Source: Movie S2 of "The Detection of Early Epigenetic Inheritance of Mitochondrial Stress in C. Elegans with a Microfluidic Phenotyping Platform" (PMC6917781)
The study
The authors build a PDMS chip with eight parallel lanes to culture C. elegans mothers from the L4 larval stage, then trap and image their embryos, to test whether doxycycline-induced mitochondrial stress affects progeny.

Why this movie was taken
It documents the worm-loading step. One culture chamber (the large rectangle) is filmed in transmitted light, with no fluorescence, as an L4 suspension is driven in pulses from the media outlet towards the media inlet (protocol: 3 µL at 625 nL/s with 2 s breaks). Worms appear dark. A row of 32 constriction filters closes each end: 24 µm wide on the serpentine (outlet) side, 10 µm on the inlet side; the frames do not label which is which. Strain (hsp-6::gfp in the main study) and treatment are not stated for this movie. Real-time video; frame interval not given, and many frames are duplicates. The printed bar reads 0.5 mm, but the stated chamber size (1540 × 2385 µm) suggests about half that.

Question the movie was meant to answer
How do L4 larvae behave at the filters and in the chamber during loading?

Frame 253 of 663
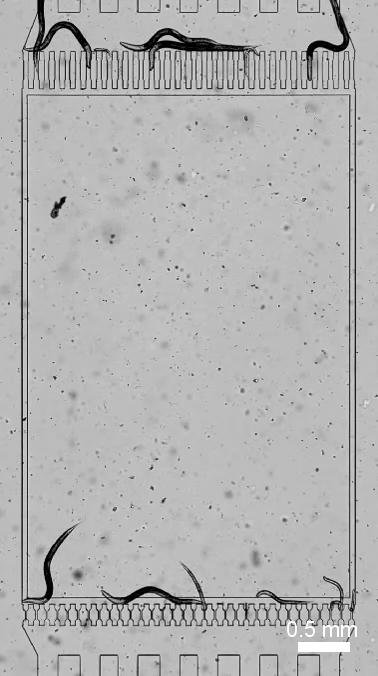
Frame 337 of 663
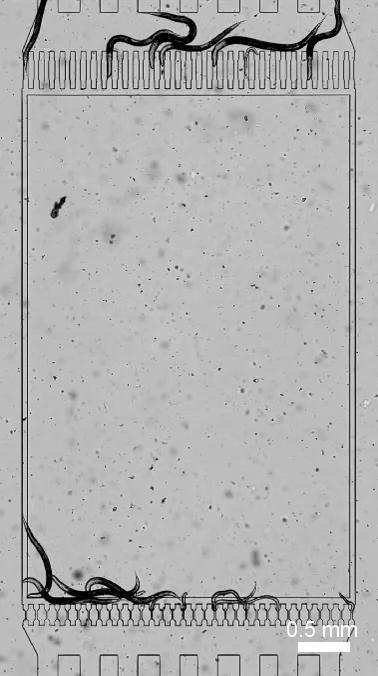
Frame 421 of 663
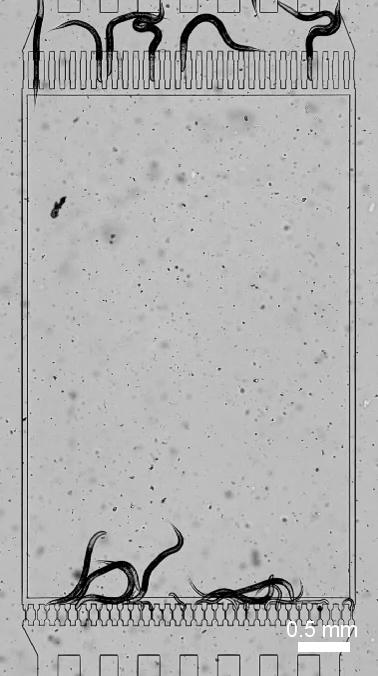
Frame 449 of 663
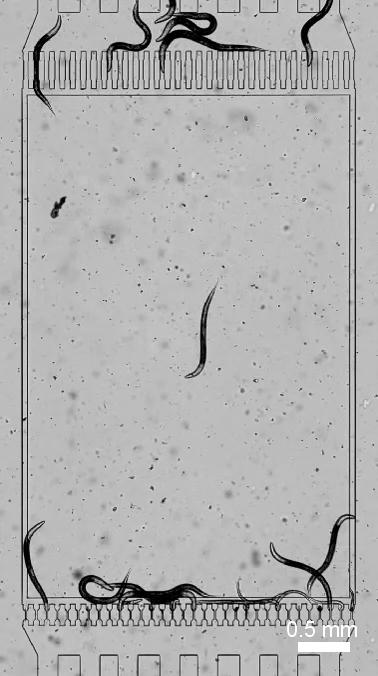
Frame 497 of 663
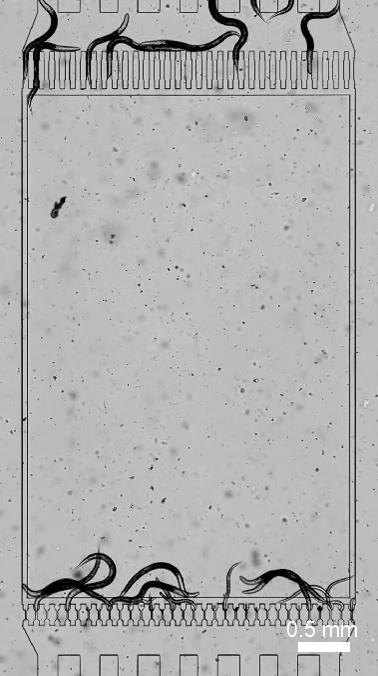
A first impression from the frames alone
L4s arrive head toward the barrier but many later hold their heads upstream. Nine of ten L4s enter head-first, and newcomers drift with the fine tail trailing upstream (253, 449). Later, many raised ends are pale, blunt, hooked heads pointing back into the chamber (379, 398, 454, 587, 607, 625, 649, 657, 663), so some animals must have turned around at the barrier. From other work, swimming C. elegans near surfaces can reorient against flow. Here the cause could be such rheotaxis, avoidance of the barrier or a wedged tail. Fine tails also point upstream (551, 641-647, 657), so the response is not uniform.

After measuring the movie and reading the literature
Some loaded worms turn round at the filter
Nine of ten young worms entered head-first, and of four that could be followed at the far filter one turned fully round, two lifted the head while lying along the filter and one stayed head-down; why they do so was not tested.

What could not be tested comes first: this movie has no scorable flow-off period, no paralysed or touch-defective animals, and no continuous identity for most worms. Cause is open.

Ten L4 larvae cross the chamber, nine head first, to the 10 um inlet-side filter. Four were followed after arrival. One turns fully: after about 30 frames mostly with head at the filter and tail upstream, its head slides up the right side wall at frames 87-89 and by 91 it faces upstream with its tail in a slit. It mostly stays so to about frame 221, with dips. A second lies along the filter and lifts its head up the left wall, but its tail is raised too. A third, followed with less certainty, lifts its head mid-filter away from any wall. A fourth keeps its head in the right corner slit to frame 567. A small larva beside the first also keeps its head in a slit. So the reader's "some animals must have turned" holds for 1 of 4 followed.

Raised ends move from 6:21 (head:tail) at frames 250-349 to 48:21 at 605-663 automatically, and from 1:5 to 14:6 by eye. But the eye count dips to 6:14 in between, the same ten or so animals recur, and p is 0.013 or 0.44 depending on the split. About six of ten are head-up at the end, p=0.75. Heads prevail at corners (17:7), not in the middle (21:28). A lasting majority is not shown.

Movie S3, with reversed flow, is mixed. With flow running, heads upstream exceed tails 46:25 across two shuffled samples, which favours rheotaxis. Near the barrier alone it is 20:17, and in nearly still fluid 7:20, partly because animals facing away can then leave. Free animals face upstream in 19 of 19 detections under flow but still about 43 of 57 in weak flow, so selection contributes.

Deflection of blocked heads with ordinary swimming is my best guess at 50%; passive rheotaxis 25%, chance 15%, sensing 10%. Tail pinning and wall guidance are inferred.

The paper's loading text, Figs 1 and 2 and supplement text do not treat orientation. The nearest paper opened shows passive upstream turning in human sperm (PMC4804285). A worm paper I recall could not be retrieved. Little is left as new. Next: follow every L4 at full frame rate with flow on, off and reversed, with paralysed controls.

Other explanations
(a) Hydrodynamic rheotaxis near a surface, passive: about 25%. FOR: S3 under flow 46:25; free S3 animals carried by flow have the head upstream in 19 of 19 clear detections (8 before f60, 11 from f540), few animals; late S2 rise 48:21. In weak flow f300-539 free S3 animals are still about 43 of 57 head-away, so this is partly selection of animals that left the barrier. AGAINST: S2 arrivals keep the tail upstream while crossing (9 of 10), though crossing is short; near the S3 barrier 20:17; f535 animal does not turn in about 30 frames.
(b) Active flow sensing or touch avoidance: about 10%. FOR: head withdraws from the slit at f85-87. AGAINST: that head stayed at the barrier most of about 30 frames first and returned at f181. No test possible here.
(c) Random reorientation from a head-first start towards equal: about 15%. FOR: 6 of 10 at the end (p=0.75); trend depends on the split; only 1 of 4 followed animals reverses. Raised heads reach slightly higher than tails (68 v 58 px), so heads may be over-scored. AGAINST: last window 48:21 automatic and 14:6 by eye, not independent.
Fixed cue such as light or gravity: not needed, since heads are seen upstream with flow in either page direction, but chip orientation in S3 is not stated.

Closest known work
PMC4804285 (opened, passages): human sperm turn and swim upstream, with unchanged flagellar beating and calcium, so passively. Same: an undulating swimmer facing upstream without flow sensing as a possible cause. Differs: sperm not worms, an asymmetry of the conical chiral flagellum, no slits, no pinned tail. PMC6917781 (source, passages opened): same device, no orientation result. Abstracts only: PMC4031982 (mammalian sperm rheotaxis), PMC9292998 (fish orientation in channel flow, hydrodynamic model), PMC3192130 (C. elegans held with head and tail free), PMC3335040 (worm orientation in devices is random). From memory, NOT verified: Yuan, Raizen and Bau 2015 on worms going against flow; searches did not return it and a guessed id was not in the open collection. Left as new: only the description of L4s reversing at a slit barrier, with 1 full reversal in 4 followed.

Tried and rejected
Flow pauses in S2 could not be measured; steps of tracked heads vary from about 39 to 79 px/frame during crossings. Automatic ends left about a quarter uncalled, so shuffled crops were labelled by eye. In S3 the first sample gave 15:5 before f300 and 7:22 at f300-540, but 9 of those tails were one pinned animal; without it 7:13. The second sample without it gave 27:17 v 19:25, p=0.13. My first version called S3 unbiased on the near-barrier count alone and gave 25 of 25 free animals; both are corrected here to 46:25 overall and 19 of 19. Following all 10 L4s was not possible through tangles; 4 were followed over limited windows. A general corner-turn rule was dropped after checks, and a size-sorting rule after a check.

